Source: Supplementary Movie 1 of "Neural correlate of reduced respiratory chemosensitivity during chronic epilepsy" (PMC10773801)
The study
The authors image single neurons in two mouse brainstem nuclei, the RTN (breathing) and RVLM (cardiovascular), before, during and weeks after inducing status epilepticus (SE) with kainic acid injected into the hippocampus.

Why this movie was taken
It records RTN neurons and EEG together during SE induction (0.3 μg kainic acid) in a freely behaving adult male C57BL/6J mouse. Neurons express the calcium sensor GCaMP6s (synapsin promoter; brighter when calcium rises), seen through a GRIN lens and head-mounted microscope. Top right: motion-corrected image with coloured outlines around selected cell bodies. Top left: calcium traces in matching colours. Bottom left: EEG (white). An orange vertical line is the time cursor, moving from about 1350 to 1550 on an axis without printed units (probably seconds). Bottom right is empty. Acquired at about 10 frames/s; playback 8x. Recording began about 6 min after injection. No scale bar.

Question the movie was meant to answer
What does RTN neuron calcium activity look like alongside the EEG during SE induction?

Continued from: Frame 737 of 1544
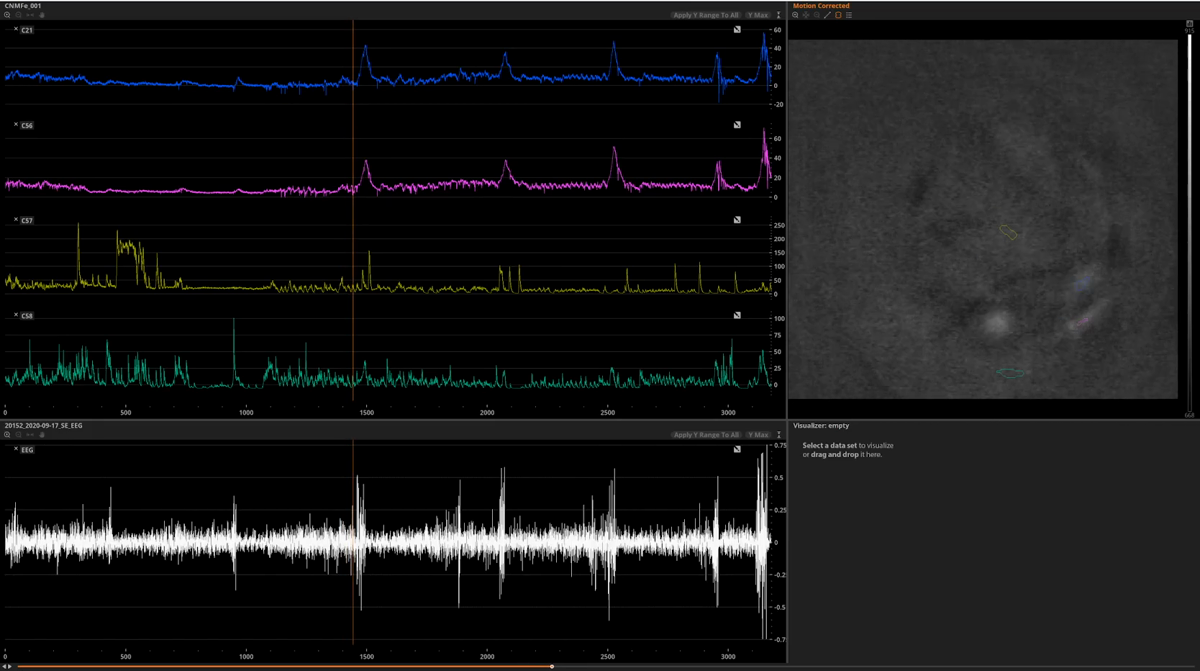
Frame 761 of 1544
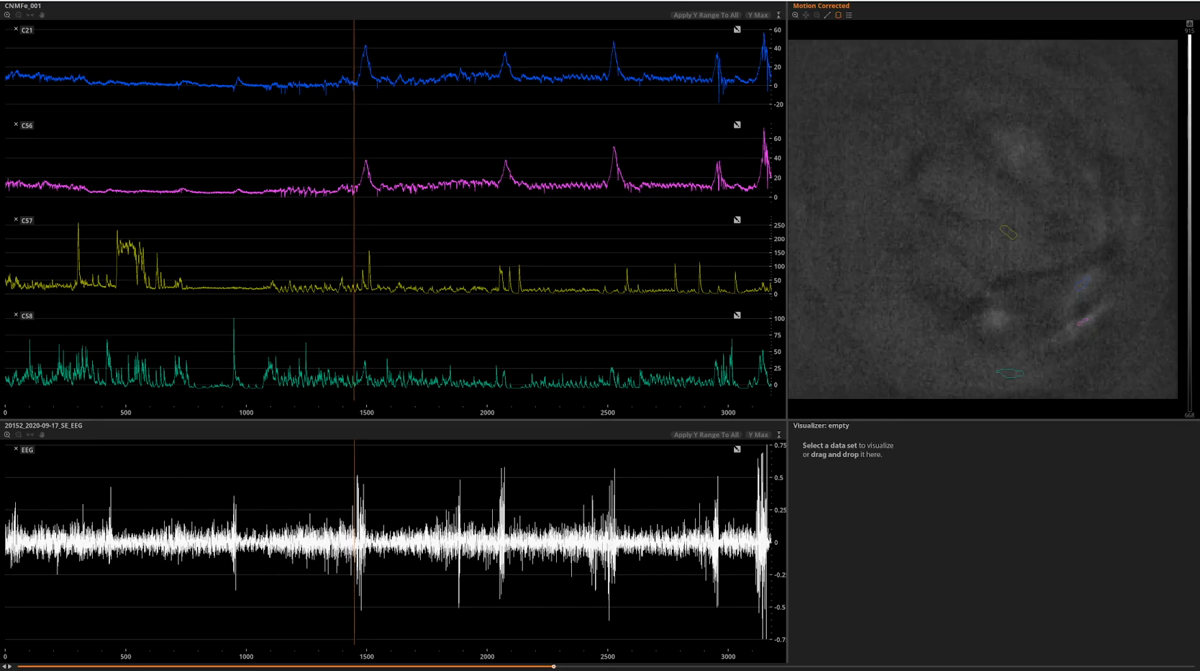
The RTN tissue probably slides back toward the depth where the vessels are sharp, with no clear sign yet of neurons being recruited. As the cursor moves from about 1444 to 1447, the vessel beside C21 darkens again into a curved band, C56 stretches into a long thin profile, and the unoutlined body dims and shrinks. C21 becomes fainter and narrower, so C21 and C56 don't brighten as a pair here.

A broad, diffuse patch on the far side of C57 from these cells also returns, having faded while the tissue was displaced. It could be a deeper cell or neuropil with rising calcium, but it was visible at the same place earlier and comes back along with the vessels, so refocusing is the simpler explanation. C57 and C58 do not clearly brighten. The EEG is still at low amplitude, with the large burst only some ten axis units ahead.

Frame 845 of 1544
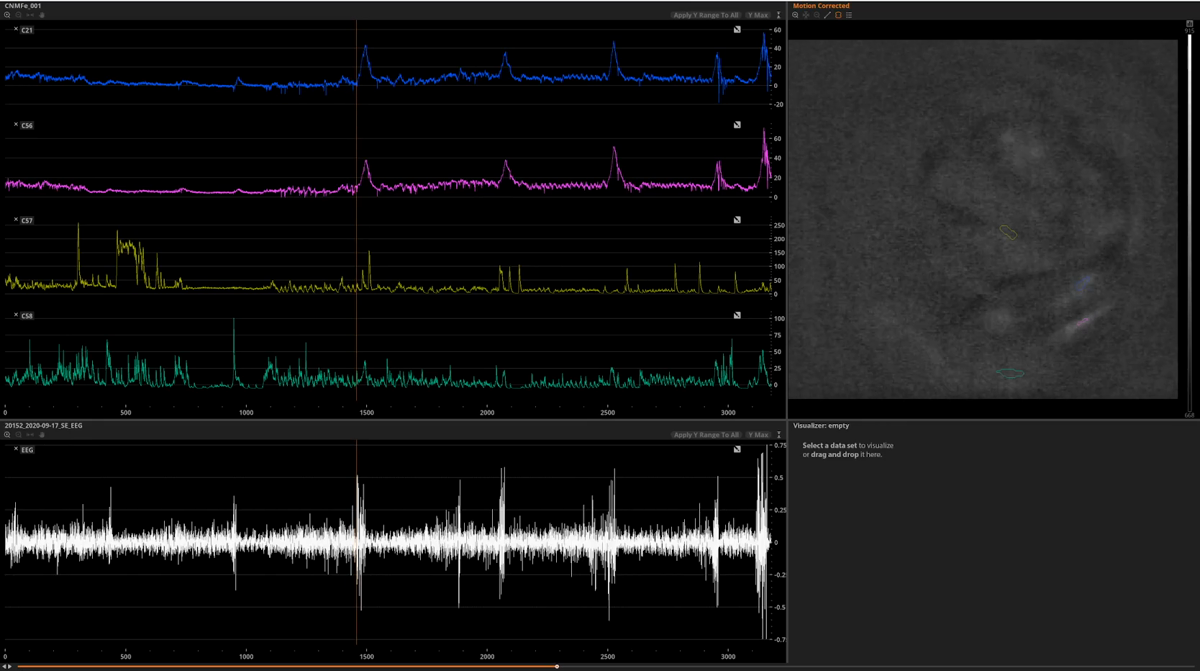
The RTN reaches the edge of the large EEG burst with C56 looking brighter but no clear seizure response. As the cursor moves from about 1447 to 1458, C56 becomes a longer, brighter streak, C21 stays near its earlier level, and the unoutlined body fades gradually. The broad patch beyond C57 resolves into a few smaller spots, so it is more likely several cells or processes than the single deeper cell I suggested. Dark vessels near it sharpen too, so a slow focal drift probably explains much of this, especially as C56 gains without C21 and neither trace shows a distinct rise.

The burst's first tall deflections lie at or just beyond the cursor. The C21 and C56 traces start to climb within a few units of them but peak only near 1495, as the burst ends. That slow build would suit sustained recruitment during the seizure discharge, longer than GCaMP6s delay alone would impose, but movement during the seizure could also contribute. C57 and C58 still show no clear brightening.

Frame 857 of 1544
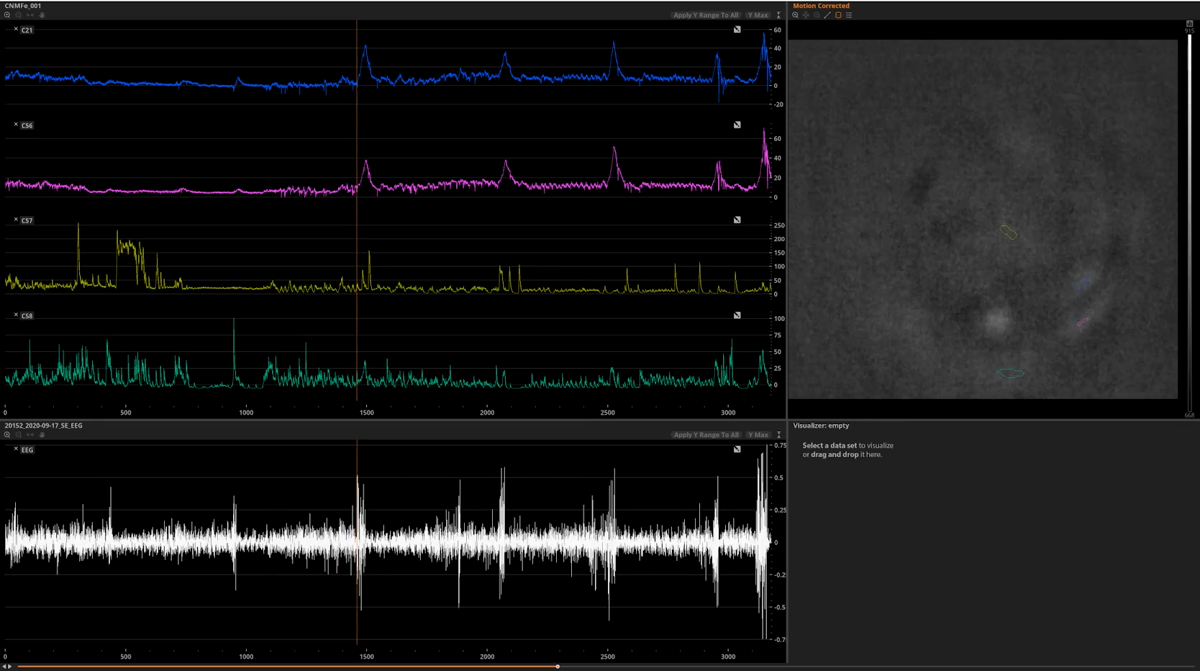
The RTN tissue probably jumps to another depth just as the EEG burst begins, so the first visible change at seizure onset looks mechanical rather than neuronal. In a single displayed image near 1458, C56's sharp streak collapses into a weak, broad band, the spots beyond C57 fade, and the vessel near C21 and C56 loses its outline. A different dark patch appears on the far side of C57, and the unoutlined body brightens. With images about 1.6 axis units apart, the jump could be faster or briefer than it looks.

GCaMP6s could brighten the body that fast, but firing would not swap which vessels are visible. Timing at the burst's edge makes a seizure-related jerk, postural change or altered breath plausible, but similar jumps occurred during quiet EEG, so it may be coincidence.

C21 spreads beyond its outline without clearly brightening, and C57 and C58 stay dim. The main C21–C56 rise is still ahead.

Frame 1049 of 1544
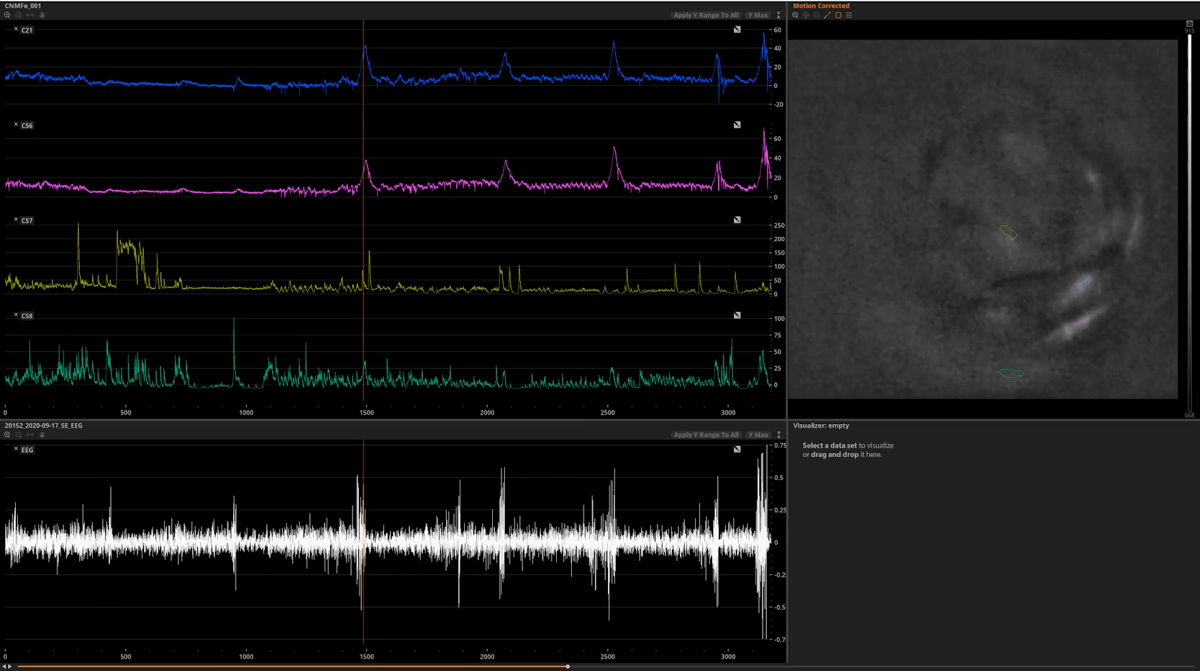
RTN neurons now show their most convincing seizure-related response: C21 and C56 probably build up calcium together as the EEG burst proceeds. The tissue returns to its vessel-sharp depth within about three seconds (if the axis is in seconds), reversing the jump at burst onset. The vessel beside C21 then stays nearly constant and the unoutlined body stays faint, yet C21 and C56 keep brightening until the cursor reaches about 1485. Their traces begin to climb within a few seconds of the burst's start. Refocusing alone fits this poorly, although small depth changes and shared neuropil could contribute.

The gradual climb suggests sustained or accumulating firing, smoothed by GCaMP6s, rather than a response to each discharge. Descending seizure drive is one candidate, and in other work kainic acid seizures were accompanied by RTN calcium activity even in anaesthetised mice without convulsive movement (PMC9643001). Arousal, or rising CO2 if breathing falters, are others not measured here. A small spot and a thin profile beyond C21 also brighten, so more cells or processes are probably involved.

Late in the burst, a patch touching C57 flares and partly fades within seconds while the vessels hold steady. This fits a brief calcium transient and the C57 trace peak near 1483. C58 shows no clear brightening in the image, so recruitment looks uneven.

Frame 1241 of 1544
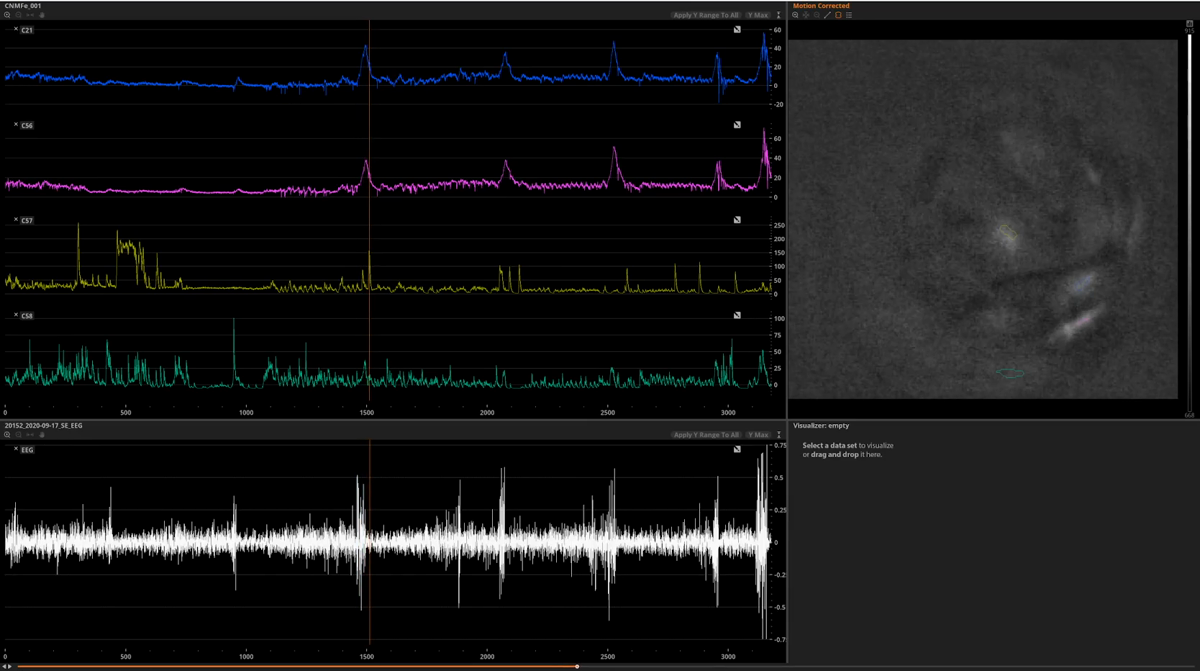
C21 and C56 pass their calcium peak and start to wind down after the EEG burst ends, while C57 fires up separately. As the cursor moves from about 1485 to 1511, the EEG drops to roughly half its amplitude just before the burst, probably postictal suppression. C21 and C56 peak near 1495, as the discharge stops, and have lost only about half of their gain some 15 seconds later (if the axis is in seconds). GCaMP6s in cortex halves within about 0.4 to 1.8 s (PMC4177405), so firing probably tapers off rather than stopping abruptly, perhaps under lingering arousal or chemical drive. The vessel beside C21 also pales late in the decline, so a small focal drift may contribute.

C58 shares the peak only briefly: a broad, faint glow over it appears near 1490 to 1497 along with a peak in its trace. The glow extends well past its outline, so background or depth change may contribute.

C57 stays dim until about 1507, then flares strongly within about four seconds, along with a tall peak in its trace. Its neighbours and the vessels don't change comparably, so a real calcium transient, probably a burst of spikes, fits better than refocusing. The glow spills past the outline, so nearby processes or scattered light may contribute. Coming after the discharge, and with similar or larger C57 events elsewhere in quiet EEG, it needn't be seizure-driven.

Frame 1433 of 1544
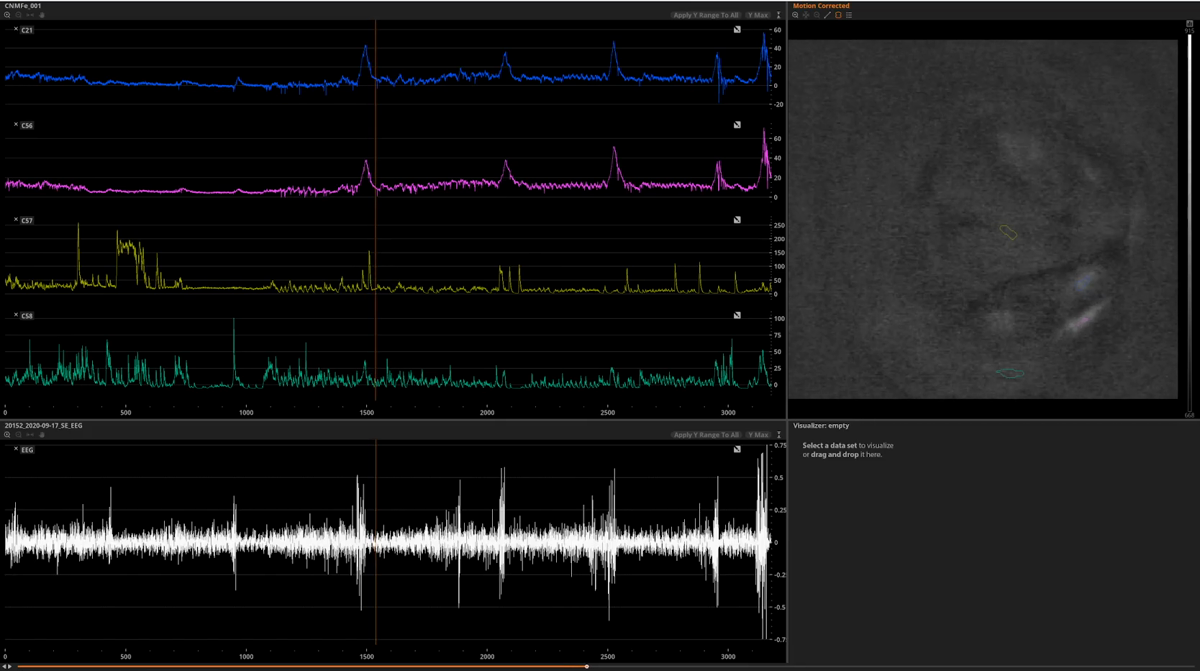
C57 ends its burst of activity while C21 and C56 finish their decline after the seizure discharge. As the cursor moves from about 1511 to 1537, C57's glow disappears within roughly the first six seconds (if the axis is in seconds) and does not return. This fits GCaMP6s clearing calcium once spiking stops, unlike C57's sustained elevation near 500. Nearby vessels remain visible throughout, so defocus alone is an unlikely cause and the real transient proposed last time gains support.

C21 and C56 stay visible but go on dimming, and their traces fall from about half of the seizure gain to near pre-burst levels. Their remaining light probably includes resting indicator fluorescence, so it need not mean continued firing. The unoutlined body brightens as C57 fades, then dims partly, while the vessel beside C21 sharpens; small depth shifts probably contribute.

C58 remains dim. EEG amplitude stays at roughly half its level just before the burst, which suggests postictal suppression, but whether RTN output or breathing is depressed can't be judged here.

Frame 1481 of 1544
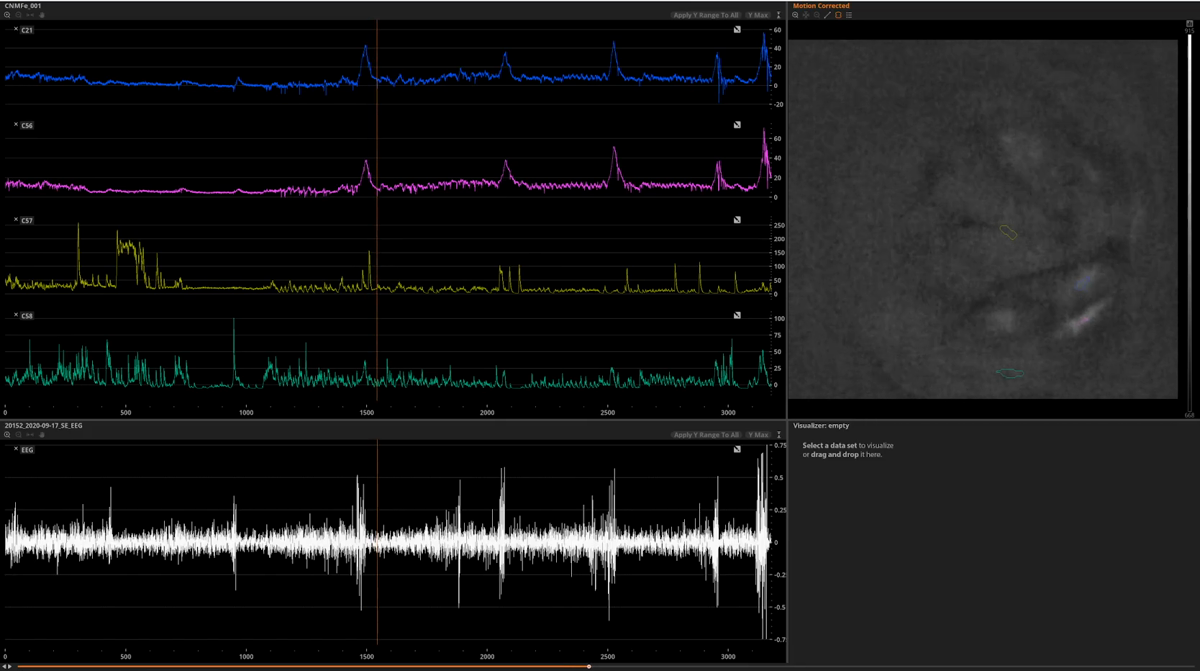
C21 and C56 hold a steady post-burst level, with no sign of renewed recruitment as the cursor advances about six units, from about 1537 to 1543. Both keep nearly the same brightness and shape, their traces stay near pre-burst levels, and EEG amplitude remains low. The cells have therefore largely finished the decline described earlier, and what remains probably combines resting GCaMP6s fluorescence with any steady firing, which this signal can't separate.

C57 stays dark after its transient and C58 does not brighten. The only clear local change is a small spot beyond C57, near the edge of the field, which fades partway through and stays faint. Its calcium may have fallen, but at about the same time the vessel beside C21 becomes traceable further toward the unoutlined body, and a dark branch beside C57 then sharpens, so a slight focal shift is the simpler explanation. That C21 and C56 barely change through it suggests that their current level is not very sensitive to a shift this small.

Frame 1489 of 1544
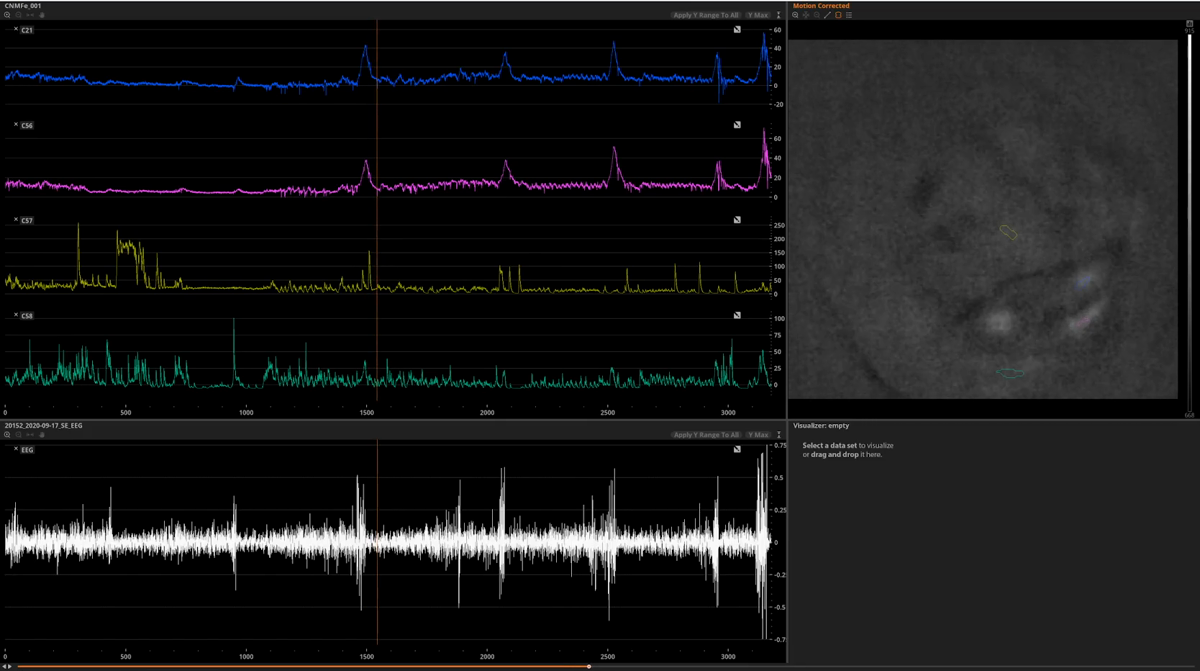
The RTN tissue probably jumps to another depth while its neurons remain in their post-burst state. Within about one axis unit (about a second, if the axis is in seconds), the unoutlined body brightens and rounds up, C56 shortens and weakens, and the spots beyond C57 fade. Different dark patches, probably vessels, appear on the side of C57 away from C21, and a curved dark line emerges at the far edge of the field. The body alone could brighten this fast with a burst of firing, but firing would not exchange the visible vessels.

C21 stays visible, C57 remains dark, and only a faint patch appears beside C58, so no recruitment is evident. EEG amplitude is low, yet much the same changes accompanied the jump at burst onset. That makes a seizure-specific jerk less necessary as the explanation there; an ordinary postural movement or deep breath could do it, though neither is recorded.

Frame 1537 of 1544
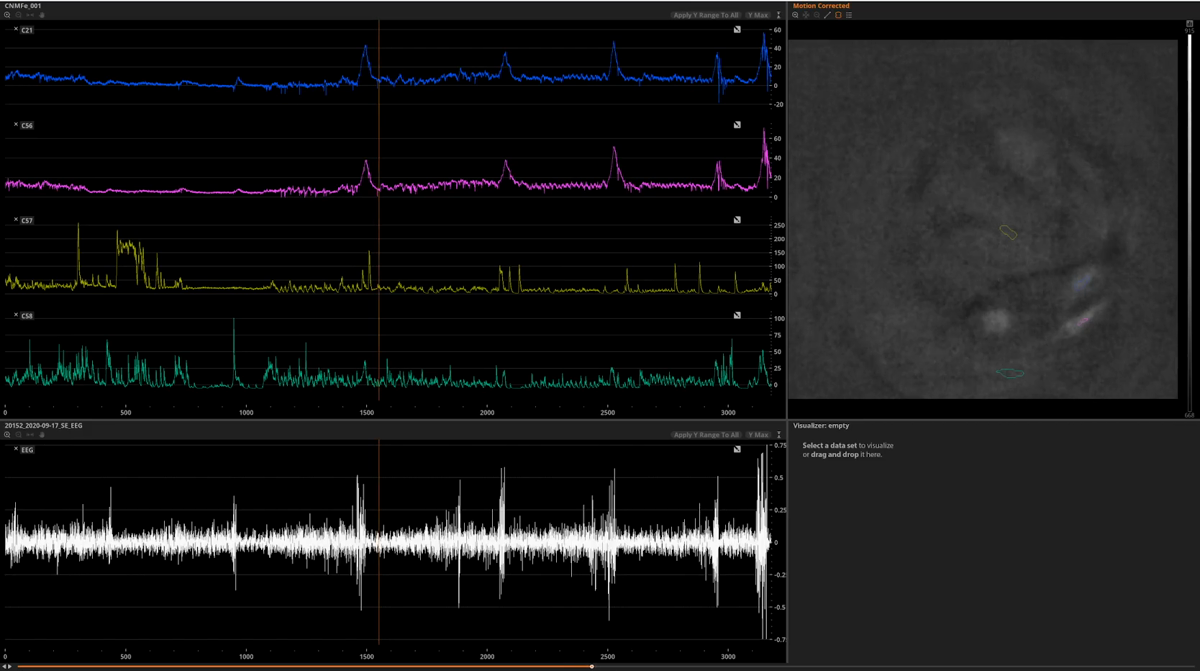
The RTN tissue probably slides part of the way back toward its earlier depth, with its neurons still in the post-burst state. Within about two axis units (cursor near 1546), C56 narrows into its elongated profile, the broad patch beyond C57 returns, and the curved dark line at the far edge fades. The vessel beside C21 then sharpens and this arrangement largely holds to about 1550. The unoutlined body dims only a little, so the tissue may rest at an intermediate depth, or that cell's calcium may be higher than before.

C21 stays visible without a distinct transient, C57 and C58 remain dim, and EEG amplitude is low, so no new recruitment is evident. Across the movie, C21 and C56 climbed with the one large discharge and took longer than it to subside, C58 showed at most a brief peak as it ended, and C57 fired before, during and after it. That suggests selective recruitment, but shared neuropil and movement limit how firmly the C21–C56 pairing can be read.

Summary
RTN neurons help set breathing drive, and GCaMP6s reports their firing as slow calcium changes. From about 1350 to 1456 (cursor units), the EEG stayed low. C57 had a modest transient near 1395 alongside a slight rise in C21 and C56; otherwise the outlined cells showed little clear activity. The tissue probably moved repeatedly through the focal plane, exchanging visible vessels and shifting the cells sideways, most strongly near 1443.

At burst onset, near 1458, another jump came first. C21 and C56 then climbed together, starting within a few units of the burst's start, and peaked near 1495 as the discharge was ending. They were still at about half of that gain near 1514 and neared pre-burst levels by about 1540. This fits sustained firing, perhaps driven by descending seizure activity, arousal or blood chemistry. C57 flared briefly late in the burst and strongly near 1512, then went dark within several units. C58 had a brief modest trace peak near 1490–1495, with a faint, broad glow over it in the image, similar in size to its quiet-period events. After the burst the EEG fell to roughly half its amplitude just before it, probably postictal suppression, while small focal shifts continued.

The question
The movie answers this partly. During the one large discharge it covers, RTN activity was uneven: C21 and C56 rose slowly with the burst and outlasted it (frames 857–1433), C57 fired before, during and after it (frames 333–400, 1049–1433), and C58 showed at most a brief peak as it ended. The full-session traces extend this: C21 and C56 peak near several large bursts (about 2070, 2530, 2950 and 3150), but not comparably near 1880, so coupling is selective. One imaged burst, few cells, shared neuropil and tissue movement (frames 619, 703–761, 857, 1489) limit the conclusion. Images refresh only about every 1.6 units, so the speed and duration of single jumps cannot be read. The recording cannot show that seizure activity caused the firing or how breathing changed, although kainic acid seizures were accompanied by RTN calcium activity in anaesthetised mice without convulsive movement (PMC9643001).

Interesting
C21 and C56 start to rise with the EEG discharge but peak only as it ends, then take roughly 15–20 s to halve if the axis is in seconds, far slower than GCaMP6s decay in cortex (about 0.4–1.8 s, PMC4177405). Chemical or arousal drive may outlast the seizure. I am moderately confident in the slow decline and unsure of its cause. Plethysmography, blood-gas measurement and neuropil-subtracted traces would test it.

C57 and C58 traces both become quiet between roughly 750 and 1070, except that C58 spikes near the 950 burst. A change in arousal or breathing state could quiet both while leaving C58 recruitable. Confidence is low, because focus could contribute and that period is not imaged here. Video, muscle recording and a calcium-insensitive reference fluorophore would help.

The tissue jumps at burst onset, but similar jumps occur in quiet EEG. Some may reflect posture or breathing effort. I am fairly confident of movement, and unsure of any seizure link. Accelerometry and breathing records across many seizures could test whether jumps cluster at onset.

